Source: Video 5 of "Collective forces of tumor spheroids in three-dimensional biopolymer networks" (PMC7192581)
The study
The authors embed tumor spheroids in 3D collagen gels with small marker beads, track matrix displacements by particle image velocimetry, and use a non-linear material model of collagen to estimate the forces the spheroids exert.

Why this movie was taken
It pairs the raw images of one spheroid with a calculated map of the collagen around it. Left: brightfield time-lapse of the equatorial plane of a spheroid made from 4000 primary human triple-negative breast cancer cells, in 1.2 mg/ml collagen with 4 µm silica beads (4x objective). No drug treatment is mentioned. Right: local matrix stiffness, computed in the radial direction relative to the spheroid center from the measured displacements and the material model; it is not measured directly. Logarithmic colors run from black (100 Pa or less) through purple and orange to pale yellow (10 kPa or more). The unstrained gel has a stiffness of 316 Pa. Imaging began after about 1 h of gel polymerization; images every 10 min for about 24 h. Clock at upper left (H:MM:SS); scale bar 200 µm.

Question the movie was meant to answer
Does the local stiffness of the collagen around the spheroid change over time, and if so, where and by how much?

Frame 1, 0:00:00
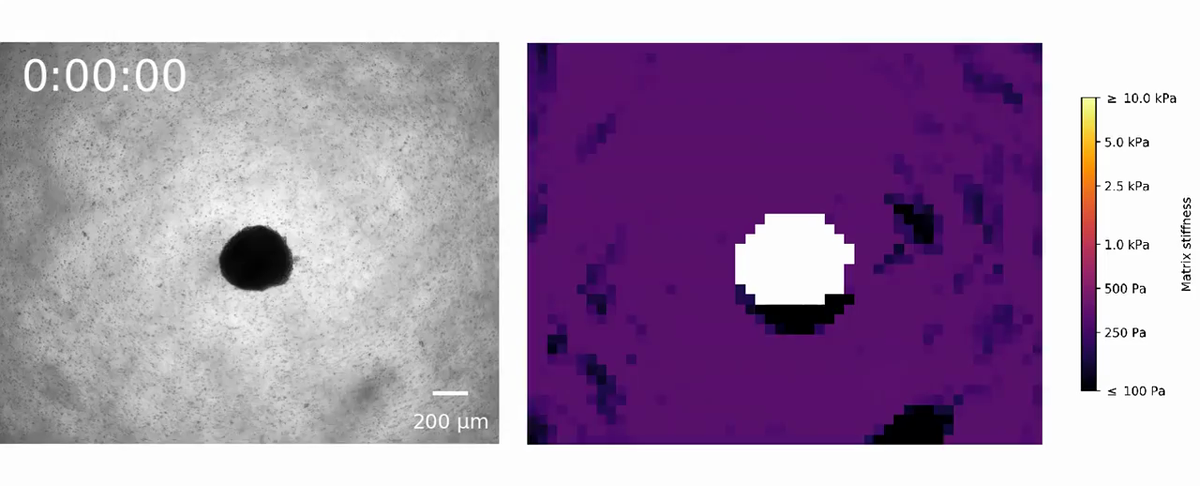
A compact ball of about 4000 patient-derived triple-negative breast cancer cells, roughly 400 µm across, sits in a collagen network that it has barely begun to load. The cells are held together by adhesions. In contractile cells generally, actomyosin tension passes through integrins to the collagen fibers, and a spheroid pools these pulls into an inward traction. Collagen responds non-linearly: fibers buckle and soften under compression, but align and stiffen steeply once stretched. Inward pulling should therefore stretch the gel along radial lines, and the experiment asks how far and how strongly this stiffens the surroundings over a day. The silica beads report matrix movement, from which radial stiffness is calculated.

At the start, the spheroid is dense and almost smooth-edged, with only slight roughness on one flank and no clear invading strands. Nearly all the surrounding collagen sits close to the unstrained 316 Pa, so no stiffened shell exists yet, although any strain built up during the hour of polymerization would go unseen. The scattered soft patches, including a crescent against one side of the spheroid, formally mean radial compression and fiber buckling. With so little displacement, however, they probably reflect small drifts or tracking errors rather than cells pushing.

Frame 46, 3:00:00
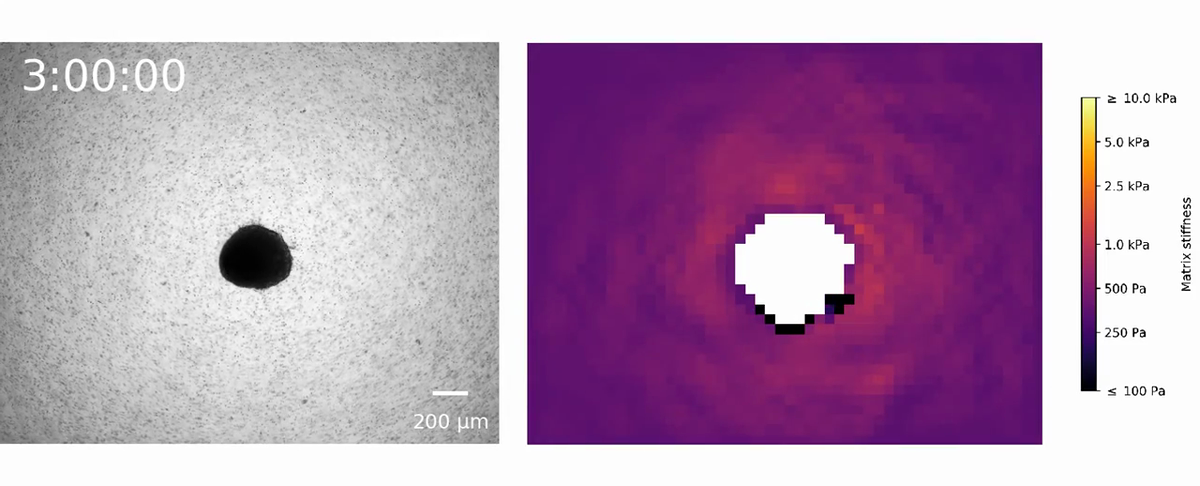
The spheroid is now pulling on its surroundings, and the collagen responds by strain-stiffening. Its first pull is the fastest: marker beads about 350 µm from its center move inward at roughly 25 µm/h between 0:20 and 1:10, then slow to about 6 µm/h. A faint radial halo appears at 0:30–0:40, strengthens clearly by 1:30, then builds more gradually. By 3:00, much of the gel within several hundred micrometers has risen from 316 Pa to roughly 500–1,000 Pa, while the far corners remain near baseline. The early rise probably reflects cells gaining integrin grip and loading the fibers through actomyosin; in other spheroids too, contraction starts soon after seeding (PMC4896628).

The halo is uneven, perhaps because adhesion or local fiber architecture varies around the ball. The spheroid hardly shrinks, and only short, fine projections roughen its rim, so stiffening precedes any obvious invasion.

The scattered soft patches vanish by 0:40, supporting tracking error rather than compression. Soft spots persist only at the mask edge. Tracking is least reliable there, but the nearby beads have come in by about 35 µm against a rim that barely moved, so some real compression of the innermost gel is also expected.

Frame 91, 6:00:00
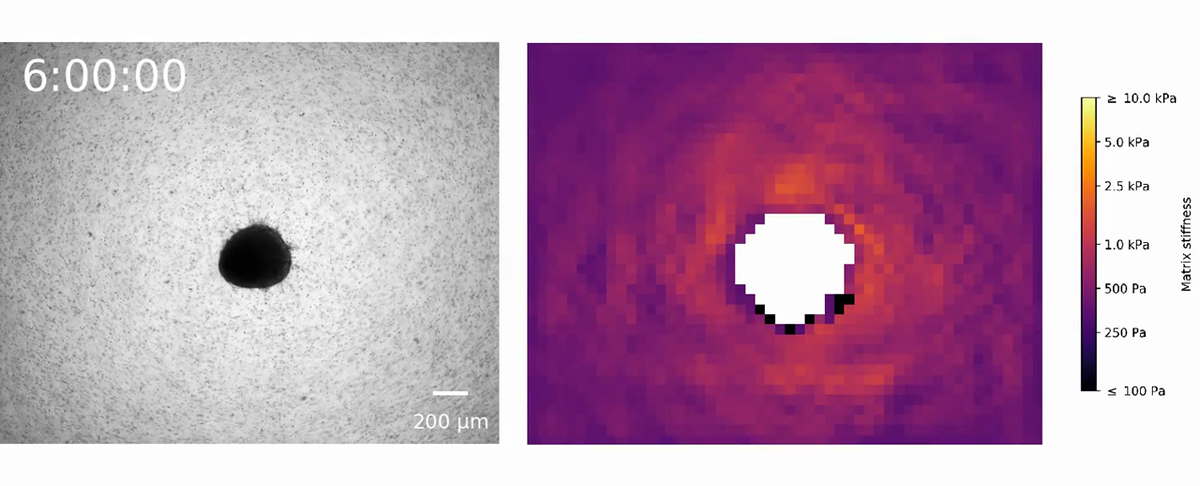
The spheroid keeps raising its traction without a visible burst or pause, and the collagen stiffens step by step. Much of the inner halo now lies around 0.7–1.2 kPa, and the stiffest patches reach roughly 1.5–2 kPa, about five to six times the unstrained 316 Pa. Stiffening also extends farther out, though the corners remain near baseline.

The same patches intensify rather than wander, which argues for persistent local loading over random tracking noise. Two of them face flanks where fine projections have become denser, so cells there may be gripping and aligning fibers more strongly. A distant stiff patch has no such counterpart, so uneven fiber architecture probably contributes too.

The map omits roughly the nearest 100 µm of gel, so this stiffening lies beyond the visible projections, consistent with fibers carrying tension outward. The spheroid still barely shrinks and shows no clear invading strands, yet beads near it have been drawn in by more than 50 µm. Cells must therefore be hauling collagen toward a rim that stays put, so the hidden innermost gel is probably being packed against the ball even though few soft spots show at the mask edge.

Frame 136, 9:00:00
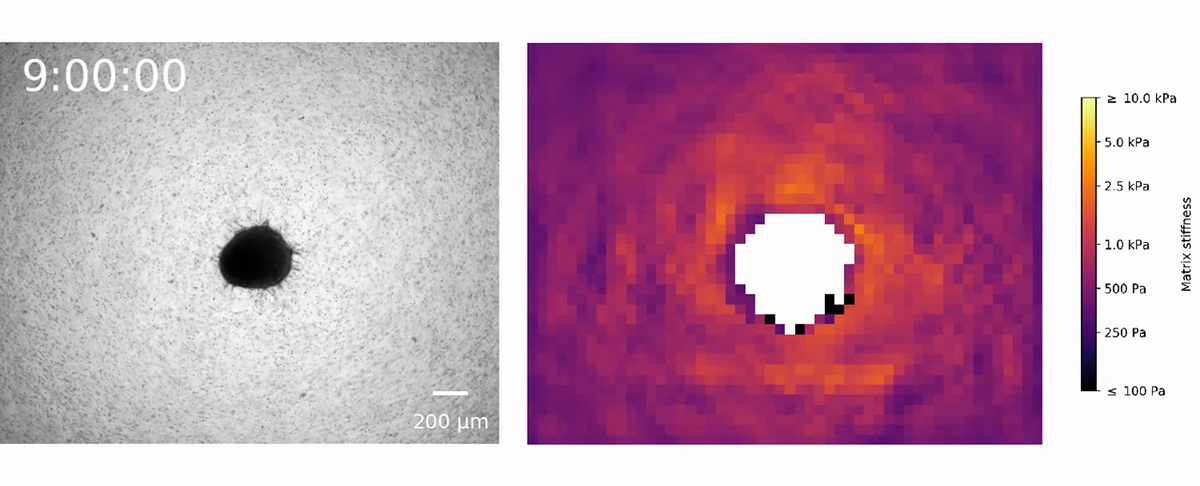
The spheroid is still increasing its pull while cells at its rim start to reach into the collagen. Fine projections that were concentrated on two flanks now fringe much of the ball, including the underside, and some extend several tens of micrometers. These are probably early invading cells or their protrusions; at this magnification the two cannot be told apart, and no cell has clearly detached.

The collagen keeps stiffening at a steady pace. Much of the inner halo reaches about 1–1.5 kPa, and the same patches climb to roughly 2–3 kPa, six to nine times baseline, while even the far corners edge up to about 0.4 kPa. Because stiffening came before this fringe and rises smoothly, the spheroid's collective contraction probably still carries most of the load, with invading cells perhaps adding to it.

The distant stiff patch appeared before the projections now on its side, so local protrusions are not required for stiffening. Soft spots at the mask edge persist and flicker. The flicker points to tracking error, but collagen drawn in by roughly 80 µm against an unmoving rim should also be compressed there, so the two cannot be separated yet.

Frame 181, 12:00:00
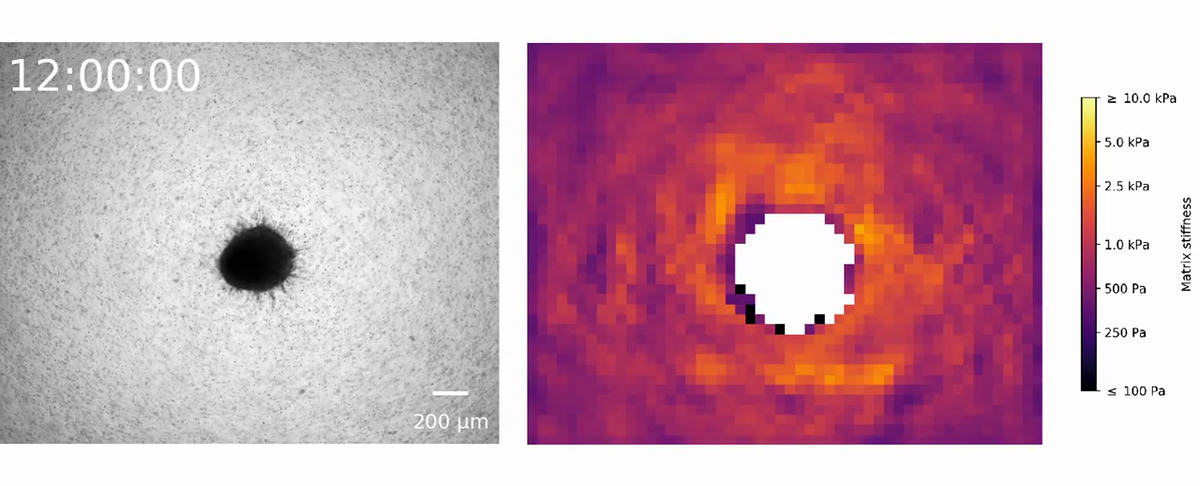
The spheroid keeps loading the collagen steadily while its invasive fringe matures. The inner halo now lies mostly around 1.2–2 kPa, and the same patches reach roughly 2.5–4 kPa, eight to twelve times the unstrained 316 Pa. The outer gel also rises, with the corners now near 0.5 kPa, so tension is still spreading outward. Because stretched collagen stiffens steeply, these values do not scale directly with force.

Projections around the rim become longer and more distinct, some approaching 100 µm, yet no cell has clearly detached. The dark core stays nearly the same size while beads about 440 µm from its center have been pulled in by roughly 100 µm. The ball therefore cannot be gathering this collagen by shrinking; its cells are probably reeling fibers in to the rim, where the collagen must pack, be taken up, be degraded or slip out of plane.

A persistent soft rim borders one flank of the mask, just inside a stiff patch, while the softest spots shift position. Bead movement underestimated beside the spheroid can explain part of it, and real slackening of the packed fibers probably adds to it.

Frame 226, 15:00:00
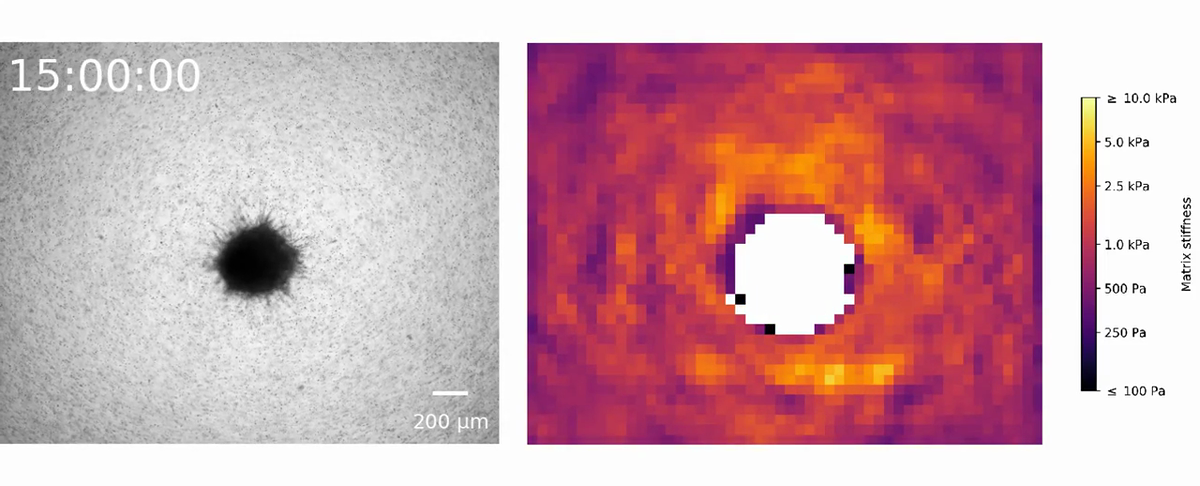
The spheroid is still tightening its grip on the collagen while the fringe of invading cells or protrusions thickens around it. Much of the inner halo now lies around 1.3–2.3 kPa, but the gel nearest the ball has stopped stiffening, at about 1.8 kPa. The strongest gain is in the distant patch, about 650 µm from the center, which overtakes the patches beside the spheroid: it peaks near 6 kPa, almost twenty times the unstrained gel, against about 3–5 kPa for the others. The patches stay where they were, so the same fiber tracts are probably being stretched further. The outer gel creeps upward too, to about 0.6 kPa in the corners.

Projections become denser and broader at their bases, giving the ball a spikier outline and a slightly wider dark body. Cells moving into these strands could explain the widening, and it again rules out bulk shrinkage as the source of pull. Collagen 900 µm away still moves inward at about 7 µm/h, so cells are probably reeling in fibers rather than merely holding them.

The softest edge spots thicken on one flank, then largely disappear, some becoming blank. Such switching points to failing bead tracking at those spots.

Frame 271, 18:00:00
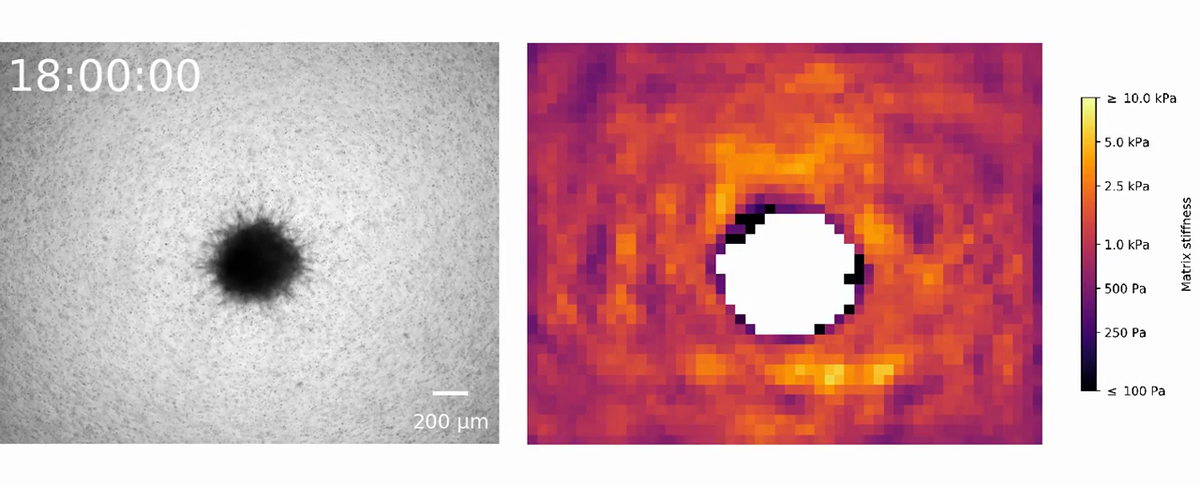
The collagen's loading is slowing and changing place while the invasive fringe keeps spreading. The gel 500–800 µm from the center lies mostly around 1.5–2.3 kPa and gains little, the same patches stand near 4–5 kPa, and the distant one just passes 6 kPa. The outer gel still creeps upward, by about 15%. Contractility and the resistance of the stretched fibers are probably coming closer to balance; steep stiffening means each further bit of strain costs much more force.

The strands grow denser and merge at their bases, and the dark body widens from about 415 to 450 µm. Strand tips advance roughly 10 µm/h, though no cell has clearly detached.

The soft rim becomes more continuous and moves outward with the expanding mask, thickening on one flank, and the band 400–500 µm from the center softens from about 1.8 to 1.5 kPa. Beads just ahead of the strands now move inward more slowly than beads farther out, so the collagen between them is being compressed. Growing spheroids elsewhere push nearby collagen outward while pulling on it farther away (PMC4896628). Real slackening therefore probably contributes here, alongside tracking disturbed by advancing cells.

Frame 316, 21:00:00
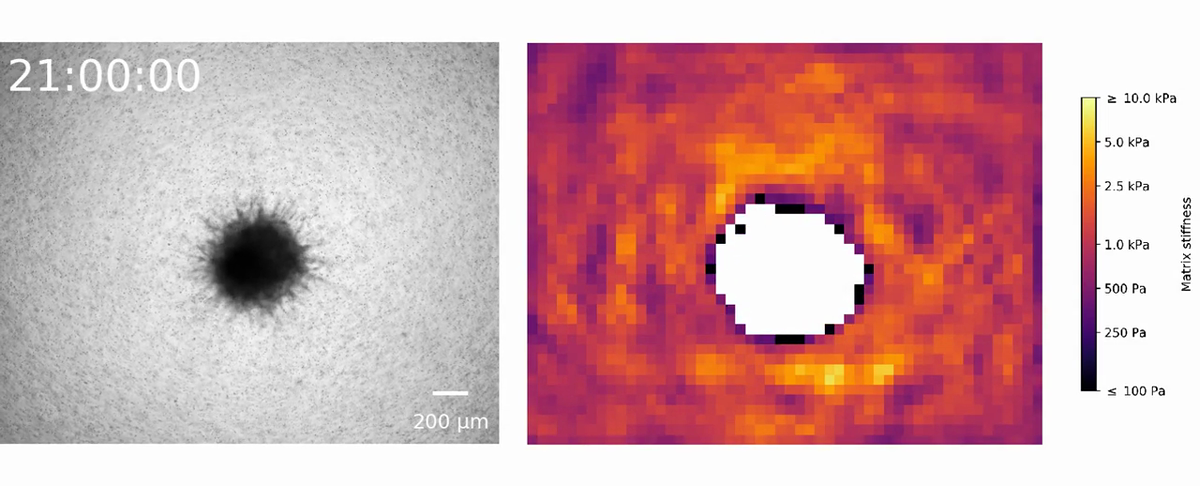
The spheroid nearly stops stretching the mid-range collagen further while its cells keep invading. The gel 500–800 µm from the center holds around 1.6–2.3 kPa and the patches change little, while the outer gel still gains about 5–7%. The pull has not ended: beads from 450 to 900 µm all drift inward by another 11–12 µm, about half the earlier speed. Because this whole shell moves in together, it is hardly stretched further, which explains the steady map. Cells are probably sustaining actomyosin tension, but lasting fiber rearrangement, which MDA-MB-231 breast cancer cells can impose on collagen (PMC5635002), could also hold part of the deformation.

Meanwhile, the strands lengthen and thicken, and the dark body widens from about 450 to 490 µm, still without a clearly detached cell.

Next to the spheroid the collagen slackens: the band 400–500 µm from the center softens from about 1.5 to 1.0 kPa. Beads just ahead of the strands almost stand still while those farther out keep coming in, so this gel is probably being squeezed between the advancing front and the collagen drawn in behind it. The blanking of the thick soft flank after 20:00 still points to tracking failure right at the mask edge.

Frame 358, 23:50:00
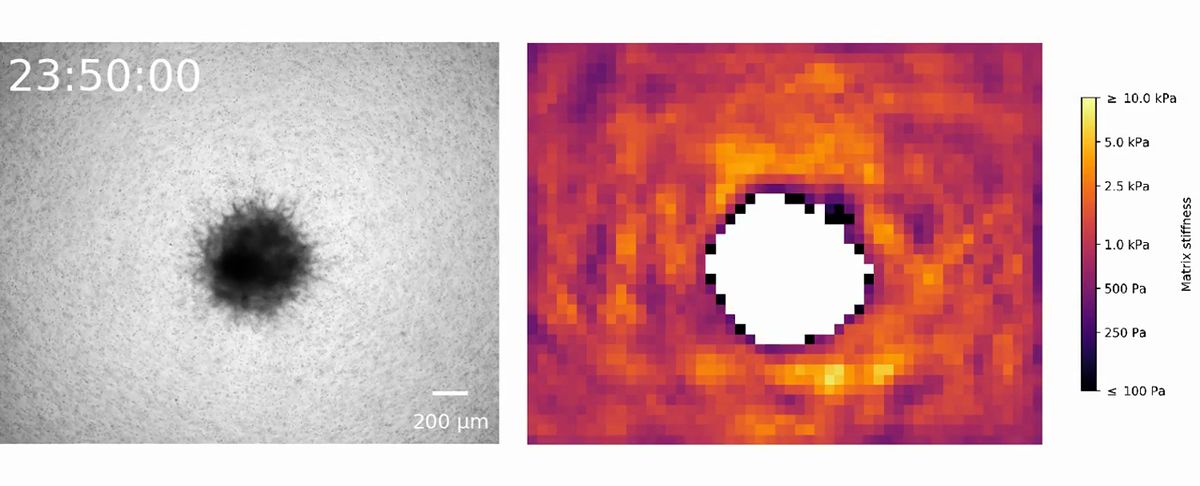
The tumor ball is loosening and spreading into the collagen while the strain farther out holds. One side has let through slightly more light since about 20:00; from 22:00 the body becomes clearly mottled, mainly on that side, and it widens to about 535 µm. Probably cells are leaving the packed interior, so light crosses fewer layers; a focus shift is possible but would less easily explain the one-sided change. The remaining dark region was the densest part from the start and may be thicker or hold dying cells, which brightfield cannot separate. No cell has clearly detached.

The gel 500–800 µm out stays near 1.5–2.3 kPa, and collagen beyond 500 µm still moves inward at about 3 µm/h. Loosening without far recoil suggests that rim cells carry the tension or that fibers have rearranged lastingly. Close by, the map softens: the band 400–500 µm out falls to about 0.6 kPa and patches beside the spheroid slip to about 3–4 kPa, while the distant patch reaches about 7 kPa, over twenty times baseline. Beads just ahead of the strands have stopped or moved slightly outward.

Very soft spots line much of the mask edge, and from about 22:00 a soft band widens on one flank. Compression by the spreading front and failing tracking probably both contribute.

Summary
A spheroid of triple-negative breast cancer cells pulls on collagen, probably by actomyosin tension through integrins, and the fiber network stiffens as it is stretched radially. At 0:00 the ball was compact and most of the gel lay near 316 Pa. The pull began fastest, about 25 µm/h near the ball within the first hour, and a stiff halo reached about 0.5–1 kPa by 3:00, before obvious invasion. Fine projections grew denser on two flanks by 6:00, fringed much of the rim by 9:00 and neared 100 µm by 12:00, while the inner halo rose to 1.2–2 kPa. Collagen about 440 µm out had by then moved in by roughly 100 µm, yet the ball had not shrunk, so bulk compaction did not supply the strain; cells probably reeled fibers in to the rim. After 15:00 the pull slowed but did not stop, the body grew from about 385 µm at the start to 535 µm, and the gel just ahead of the strands softened, probably partly because it was compressed between the spreading front and incoming collagen. After 22:00 the body became mottled and less opaque, probably as cells left the packed interior. No cell clearly detached.

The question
Yes: calculated stiffness rises over time, most strongly around the spheroid. From 316 Pa at 0:00, the inner halo reaches roughly 0.7–1.2 kPa at 6:00 and 1.2–2 kPa at 12:00. Gel 500–800 µm from the center levels off at 1.5–2.3 kPa by 18:00, a five- to sevenfold gain. Most patches peak at 4–5 kPa, about fifteenfold, and a distant one climbs to about 7 kPa. The outer gel rises two-and-a-half- to three-and-a-half-fold and still creeps up at the end. Nearest the mask the trend reverses: the band 400–500 µm out peaks near 1.8 kPa around 13:30 and falls to about 0.6 kPa by 23:50. The movie answers clearly for direction and timing, but only partly for amount and place: stiffness is model-derived, radial only and read from a logarithmic scale, the nearest gel is masked, edge values are unreliable, and only one spheroid is shown.

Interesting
1. Invasion continues after mid-range stiffening levels off (18:00–23:50). Collagen 500–900 µm out keeps moving inward together, at about 3–4 µm/h instead of 7, so it is displaced without being stretched further. Cells may sustain tension while spreading, or lasting fiber rearrangement, known around breast cancer cells (PMC5635002), may hold part of the strain. The mismatch is fairly certain, its cause is not. Relaxing the cells with cytochalasin D at 12:00 and 22:00 and measuring recoil would separate held tension from permanent strain.

2. Stiff patches stay in place for many hours, and the stiffest is a distant one that formed before projections appeared on its side. Fiber architecture may channel force, or tracking may be biased there. Persistence is clear; the cause is a guess. Reflection imaging of fibers from before loading, with repeat spheroids, would test it.

3. The body loosens, mainly on one side, and nearby gel softens, without far-field recoil. The spreading front may push on collagen it once pulled, as seen around other spheroids (PMC4896628), rim cells may carry most of the load, or interior cells may be dying or dispersing; tracking errors near cells add to the softening. Confidence is moderate for loosening and near-field compression, low for their cause. Confocal imaging of fibers, nuclei, E-cadherin and a death dye, with laser ablation of rim or core, would distinguish these.

